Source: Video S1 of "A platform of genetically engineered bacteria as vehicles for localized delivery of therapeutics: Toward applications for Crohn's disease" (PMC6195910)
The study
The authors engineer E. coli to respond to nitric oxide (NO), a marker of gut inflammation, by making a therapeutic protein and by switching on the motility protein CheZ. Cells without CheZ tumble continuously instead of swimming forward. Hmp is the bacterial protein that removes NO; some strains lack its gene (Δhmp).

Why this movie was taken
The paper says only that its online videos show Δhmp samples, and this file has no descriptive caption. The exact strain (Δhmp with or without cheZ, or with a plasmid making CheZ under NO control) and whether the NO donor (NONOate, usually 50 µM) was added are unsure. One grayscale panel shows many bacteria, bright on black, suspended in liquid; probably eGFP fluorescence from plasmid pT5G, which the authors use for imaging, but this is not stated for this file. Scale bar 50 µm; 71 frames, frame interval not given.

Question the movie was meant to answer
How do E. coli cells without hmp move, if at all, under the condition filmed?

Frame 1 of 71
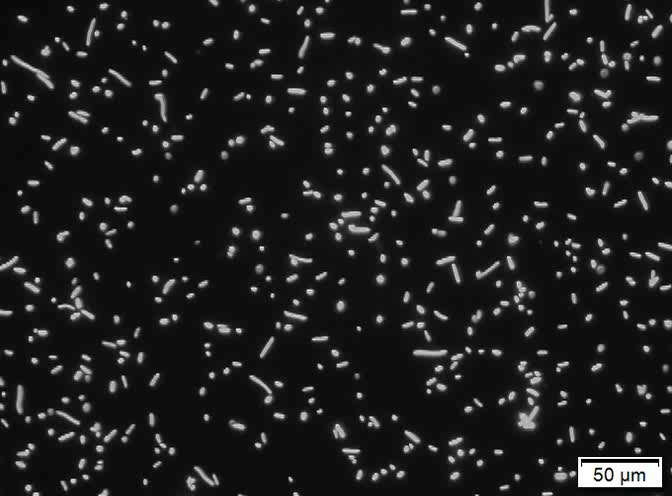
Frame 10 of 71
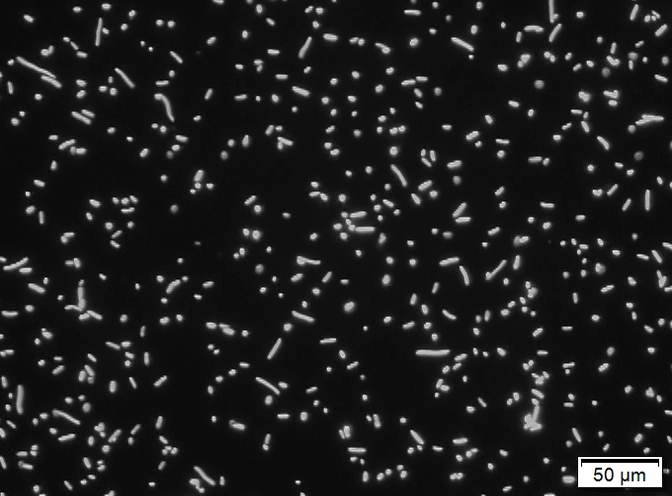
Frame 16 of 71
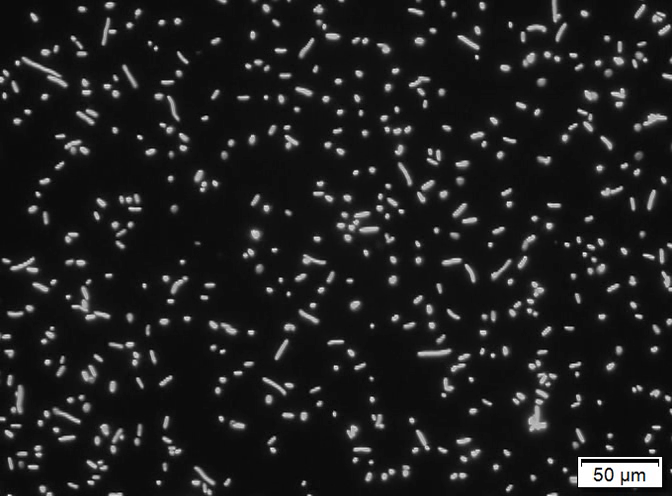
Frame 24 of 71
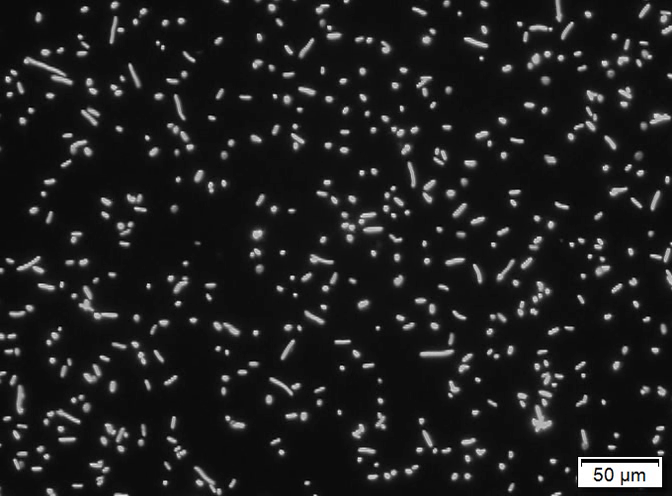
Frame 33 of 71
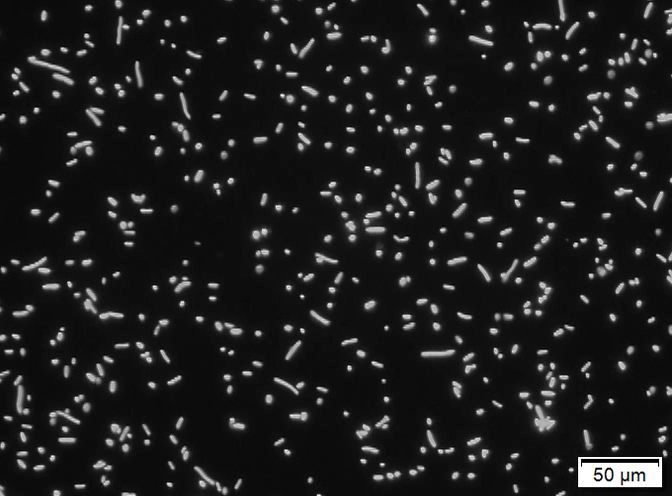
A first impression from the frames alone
Long drifting filaments turn mostly one way through large angles, perhaps too far for free Brownian rotation. Seen: each of these filaments starts leaning with its upper end upstream, passes through upright and ends leaning downstream. By eye each turns about 60-90°, with little sign of back-and-forth in the sampled frames. Two others in the close-up turn the opposite way, so the whole field is not rotating. Established: rotational diffusion falls roughly as the cube of length. Inference: for a free rod about 13 µm long in water I estimate a rotational diffusion constant of a few thousandths of a rad²/s. At the guessed 0.1 s per frame, heat would turn it only about 10° in 47 frames, while the filament in the close-up turns about 60°. So either the interval is much longer than 0.1 s, or a torque from shear or flagella acts on the filaments. The notes' statement that thermal rotation suffices, and the summary's comparison with tumblers based on 0.1 s, are therefore open to question.

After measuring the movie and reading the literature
Some long, non-swimming bacteria turn steadily
Six of 20 long, non-swimming bacteria drifting in this movie turned more than 40 degrees, further and more steadily than heat alone should turn them in about ten to twenty seconds; uneven flow of the liquid is the likeliest cause but was not shown directly.

The direct test of the favoured cause, the tilt of each rod in a measured shear, cannot be run on this movie, and some indirect tests came out against it. What is seen and what is inferred are kept apart here.

Seen. Cells do not swim; most drift together to the right while some stay fixed. This is probably RM15 (delta-hmp) after nitric oxide, inferred from the supplement's list and the files' motility. All three named filaments turn as described, by 78, 89 and 72 degrees, with reversals below 3 degrees over the stretches free of contact. They are the striking ones: 6 of 20 clean long filaments turned more than 40 degrees and the median turn is 16. Both directions are equally common.

Can heat do it? Frames are uneven, 71 frames holding 95 ticks. Diffusion of short cells and swimming speed in S2 against the printed value put a tick at about 0.1-0.2 s. Heat should then turn these filaments 11-16 degrees rms; they turn 42. Without any clock, successive turns correlate at 0.60, or 0.52 without the three, where Brownian rods stay below about 0.2. Only 12 of 20 are positive one by one. A torque therefore acts on a minority, not on long filaments in general.

Inferred. Shear from the drifting liquid is the likeliest source, about 65%. Neighbouring cells keep different speeds, as if flow grows with height, and 24 of 34 filaments turn more when the drift is fast than when it is slow (p = 0.016). But late beats slow in 18 of 23 while early beats slow in only 15 of 26 (p = 0.33), so a trend with time is nearly as good. Turning is unrelated to a filament's own speed (rho = -0.08, n = 40), and persists in the slow epoch. In S3, 12 of 17 slow-moving, probably tethered filaments swing with the flow, but 0 of 9 freely drifting ones do, so S3 supports dragging on glass as much as free shear. In-plane swirl is excluded. Residual motor torque is not.

The source passages, Appendix S1, Fig S1, Fig 1 and Fig 2 show no rotation of immobile cells. Turning of non-motile E. coli in near-wall shear is established (PMC5082759). Only this instance is new, with its cause unproven. Its use is a caution: turning in a drifting sample need be neither tumbling nor heat. Stopping the flow, or a motor mutant, would settle the cause.

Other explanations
Contact with neighbours or one end dragging on the glass (about 15% as main cause): 12 of 17 slow-moving filaments in S3 swing this way, and 3 of the 6 strong turners here drift slower than the typical cell (relative speed 0.65, 0.70, 0.79); the other 3, the named ones, do not (0.87, 1.13, 1.20). Filament 188 turned 49 deg before its contact.

Weak flagellar torque left in some cells (about 10%): would give persistent turning in a minority, with either sign, and no dependence on own speed, all as seen. It does not predict the flow link, which is itself modest. The paper calls the cells immobile but did not test motor rotation. Needs a motA or fliC mutant, or stopped flow.

Pure Brownian rotation (about 5%): fits short-lag rotation of the shorter rods (0.15 s/tick implied at 6 um) and perhaps most of the 14 of 20 that turned less than 40 deg. Persistence rejects it for the set, whatever the clock; size alone would fit at 1-1.5 s/tick, against two independent clocks.

Rotation or in-plane swirl of the field (about 2%): predicted turns -4 to +4 deg, rho = -0.10 with observed, p = 0.65, n = 21.

Other or unknown: about 3%.

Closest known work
Nearest: PMC5082759 (opened), which states, citing Kaya & Koser 2009 (not opened), that non-motile E. coli in near-surface shear simply follow Jeffery orbits. Same: passive E. coli turning near a surface. Different: imposed, known shear; here an uncontrolled drift and long filaments, probably NO-treated. What is left as new is only this instance, with its cause unproven.
PMC6668461 (opened): rods or dead bacteria perform Jeffery orbits; in-plane turning goes with shear and tan(pitch). Subject is live smooth swimmers.
PMC7351478 (opened): passive elongated objects make noisy Jeffery orbits; subject is swimming cells.
PMC5869621 (opened): simulated Brownian nanorods in shear near a wall.
PMC5435708 (opened): separates Brownian from active turning in elongated E. coli by length; no flow.

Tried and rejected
Uniform frame interval: rejected, steps double regularly. First clean-track filter returned nothing because of a pixel/um error, fixed in a check. Track 630 (later part of filament 188, merged with a neighbour) dropped and refitted by a line. In-plane vorticity: negligible. Start angle: no clear rule for the sign. Own speed as proxy for height: no relation to turning. Early vs slow epoch alone: not significant. S3 free filaments: no flow-locked turning, 0 of 9. S2 and S4 as no-flow controls: not usable. Unfiltered mean-square angle curves are inflated by contacts.

